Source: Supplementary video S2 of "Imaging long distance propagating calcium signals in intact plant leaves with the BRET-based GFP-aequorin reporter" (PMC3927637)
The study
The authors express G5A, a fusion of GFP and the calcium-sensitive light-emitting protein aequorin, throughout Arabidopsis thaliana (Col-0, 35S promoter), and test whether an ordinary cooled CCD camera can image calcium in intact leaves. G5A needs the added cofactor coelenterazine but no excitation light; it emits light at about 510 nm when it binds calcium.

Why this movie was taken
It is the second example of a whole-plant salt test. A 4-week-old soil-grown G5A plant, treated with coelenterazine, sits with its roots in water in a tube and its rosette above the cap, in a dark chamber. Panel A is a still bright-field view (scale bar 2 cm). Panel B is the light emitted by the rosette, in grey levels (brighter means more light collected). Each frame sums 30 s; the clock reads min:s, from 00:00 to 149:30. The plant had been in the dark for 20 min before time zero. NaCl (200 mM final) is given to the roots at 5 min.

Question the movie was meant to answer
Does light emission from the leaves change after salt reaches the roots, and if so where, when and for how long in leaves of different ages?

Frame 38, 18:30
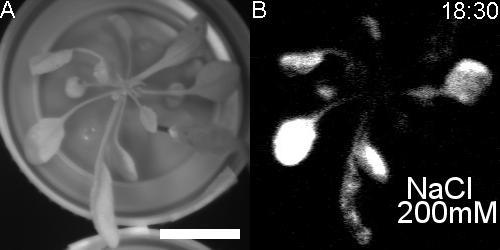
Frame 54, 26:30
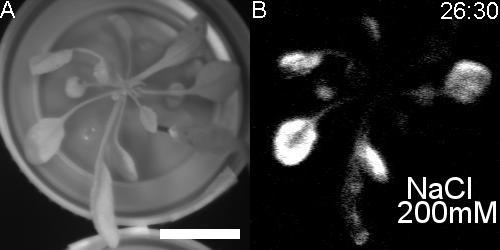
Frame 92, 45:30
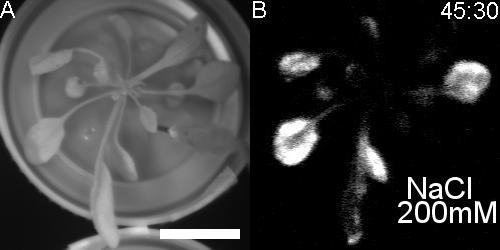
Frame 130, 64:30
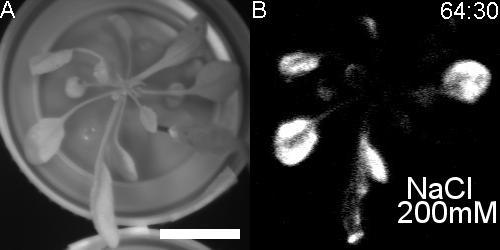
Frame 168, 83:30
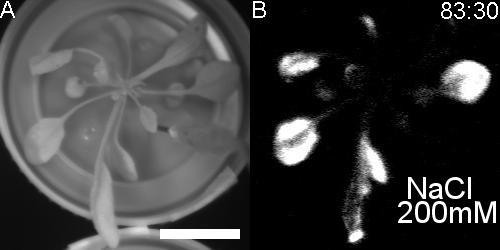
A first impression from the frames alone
Calcium declines and then climbs again for over an hour with no front and a sharp distal-basal contrast. Seen: emission falls to a low near frame 51, then rises slowly until about frame 200. The saturated boundary shifts at only about 0.003 mm/s, and the petiole-facing part stays weaker. Even the zone that fired first catches up. Known: aequorin is consumed, so rising light requires charged probe and increasing calcium access. Inference: a second, slow stimulus such as sodium build-up or water deficit acts locally. An alternative is progressive loss of membrane integrity in individual cells, each discharging its probe, which would sum to a smooth rise and mean injury rather than signalling. Ongoing probe recharging is also possible.

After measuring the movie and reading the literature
Salted plant's leaves slowly brighten again after fading
In one salt-treated Arabidopsis plant, five of six expanded leaf blades that had flared and faded slowly brightened again over the next one to two hours, which a second salted plant did not do in 82 minutes; whether salt caused this is untested.

The decisive control is missing: no unsalted mature plant was filmed, so this movie cannot say that salt causes the late climb. One measurement speaks against salt: the right leaf was already brightening by 27% in the five minutes before salt.

The climb itself is real. In the right-hand blade, light flares twice after salt, falls to a trough at about 25 min, then rises for some 75 min to a plateau at least 1.8 times the trough. During the main rise a small leaf and the petiole dim, empty regions stay dark and the outline stays still, so camera gain and leaf movement do not make it. Over half the blade's pixels saturate, so the plateau is a lower bound.

It is not peculiar to this leaf: 5 of 6 expanded blades regain at least 1.2 times their trough, while the big left leaf hardly changes (1.04). Nor is it general: in the other salted plant 0 of 5 measured regions do so over 82 min, although 4 of 6 blades here do within the same time.

'No front' is half right. No sharp edge travels, but in the right blade distal tissue turns up first and tissue nearer the petiole up to three quarters of an hour later, an apparent 0.002 mm/s. Distal-first order appears in 4 of 6 blades and is weak or absent in two. The boundary at fixed brightness moves more slowly than first reported.

Aequorin is spent as it glows, so rising light needs charged probe and more calcium or more probe (established knowledge). Graded calcium is the simplest inference, not shown. A simulation shows that abrupt cell discharges lasting under about a minute would have added visible flicker; none is seen, but leaks over several minutes would escape this test, so gradual injury remains open. Recharging is also open. Places brightest during the second phase gain least, so probe use may help shape the contrast, though position matters separately.

Darkness is a serious rival: unsalted seedlings brighten in the dark, though they peak at 40-60 min, near 30 min in another study, against about two hours or more here.

The paper plots only the other plant and notes that this one lasted 150 min with different kinetics; it does not describe a second climb. The nearest salt papers opened describe second peaks within two minutes, early stem waves or lowered basal calcium after days. 

Next test: water-only and sorbitol plants for 150 min, unsaturated, with total probe discharged at the end.

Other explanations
Dark- or time-of-day-related calcium change, independent of salt (about 25%). For: the right leaf rose 27% in the 5 min before salt; unsalted G5A seedlings rise about 2.5-fold to a peak 40-60 min after dark onset with a small hump near 125 min (Fig. 5C); PMC7028143 reports a cytosolic peak near 30 min. Against: the plateau here is at about 115-170 min of darkness, later than both; other blades were near flat before salt; Movie 1 lacks it.
Progressive loss of membrane integrity (about 20%). Fits a smooth distal-first rise after 200 mM salt. The noise test now has a positive control: simulated one-off discharges (assumed 125 grey units per cell) raise variance/mean from 1.83 to 4.18, 3.03 and 2.26 for decay times of 0.25, 0.5 and 1 min, but only to 1.94 at 2 min and 1.84 at 10 min. Real values during the climb (about 2.0) match the decline. So abrupt discharges under about 1 min are unlikely; slow leaks are NOT excluded. No viability data.
Continued probe recharging (about 5-10% as main cause). Not excluded; uneven uptake could differ by leaf. Does not easily explain structures that dim meanwhile.
Probe consumption shaping the pattern (contributor, about 50%). Regions brightest at 9-17 min gain least (rho -0.44; -0.42 after allowing for position); position also holds independently (+0.52). It cannot itself make light rise.
Gain, background or drift (under 3%): contradicted by checks. Saturation is real: it hides plateau height and sharpens the apparent edge.

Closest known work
Nearest: PMC3927637 (source, opened): a rapid peak, then a slow rise and fall over 50 min after root salt, and a note that S2 lasts 150 min with different kinetics. Left as new: the second climb after the trough, its distal-first order, its leaf differences. PMC7028143 (opened, passages): prolonged dark-induced cytosolic aequorin rise in seedlings, peak about 30 min, decaying over 2 h; no salt, earlier. PMC4344247 (opened, passages): biphasic NaCl response in Col-0 seedlings, but the second peak is at 30-120 s. PMC6206402 (opened, passages): days on NaCl lower basal calcium light in seedlings, the opposite direction. PMC10816847 (opened, passages): root NaCl wave in potato stem with Fluo-4, sorbitol weaker; starts almost immediately; leaf blades over hours not imaged in what I read. Others seen only as search openings. Seven of ten searches made; older aequorin papers outside the open subset were not reachable.

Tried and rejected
Gain or background drift, leaf movement: rejected. A single planar front: R2 0.32. Consumption alone as cause of the contrast: position effect remains. Pre-salt brightness as spatial predictor of the climb: none at f100. Half-times from decay-plus-sigmoid fits: many hit bounds because curves are cut at saturation, not used. A common distal-first order in all blades: fails in the left and is weak in the long lower blade. My earlier use of the noise test against cell death in general: narrowed to abrupt discharge only. My earlier use of the small leaf and petiole as steadily dimming: they rise slightly very late, so they argue against gain only during the main climb.

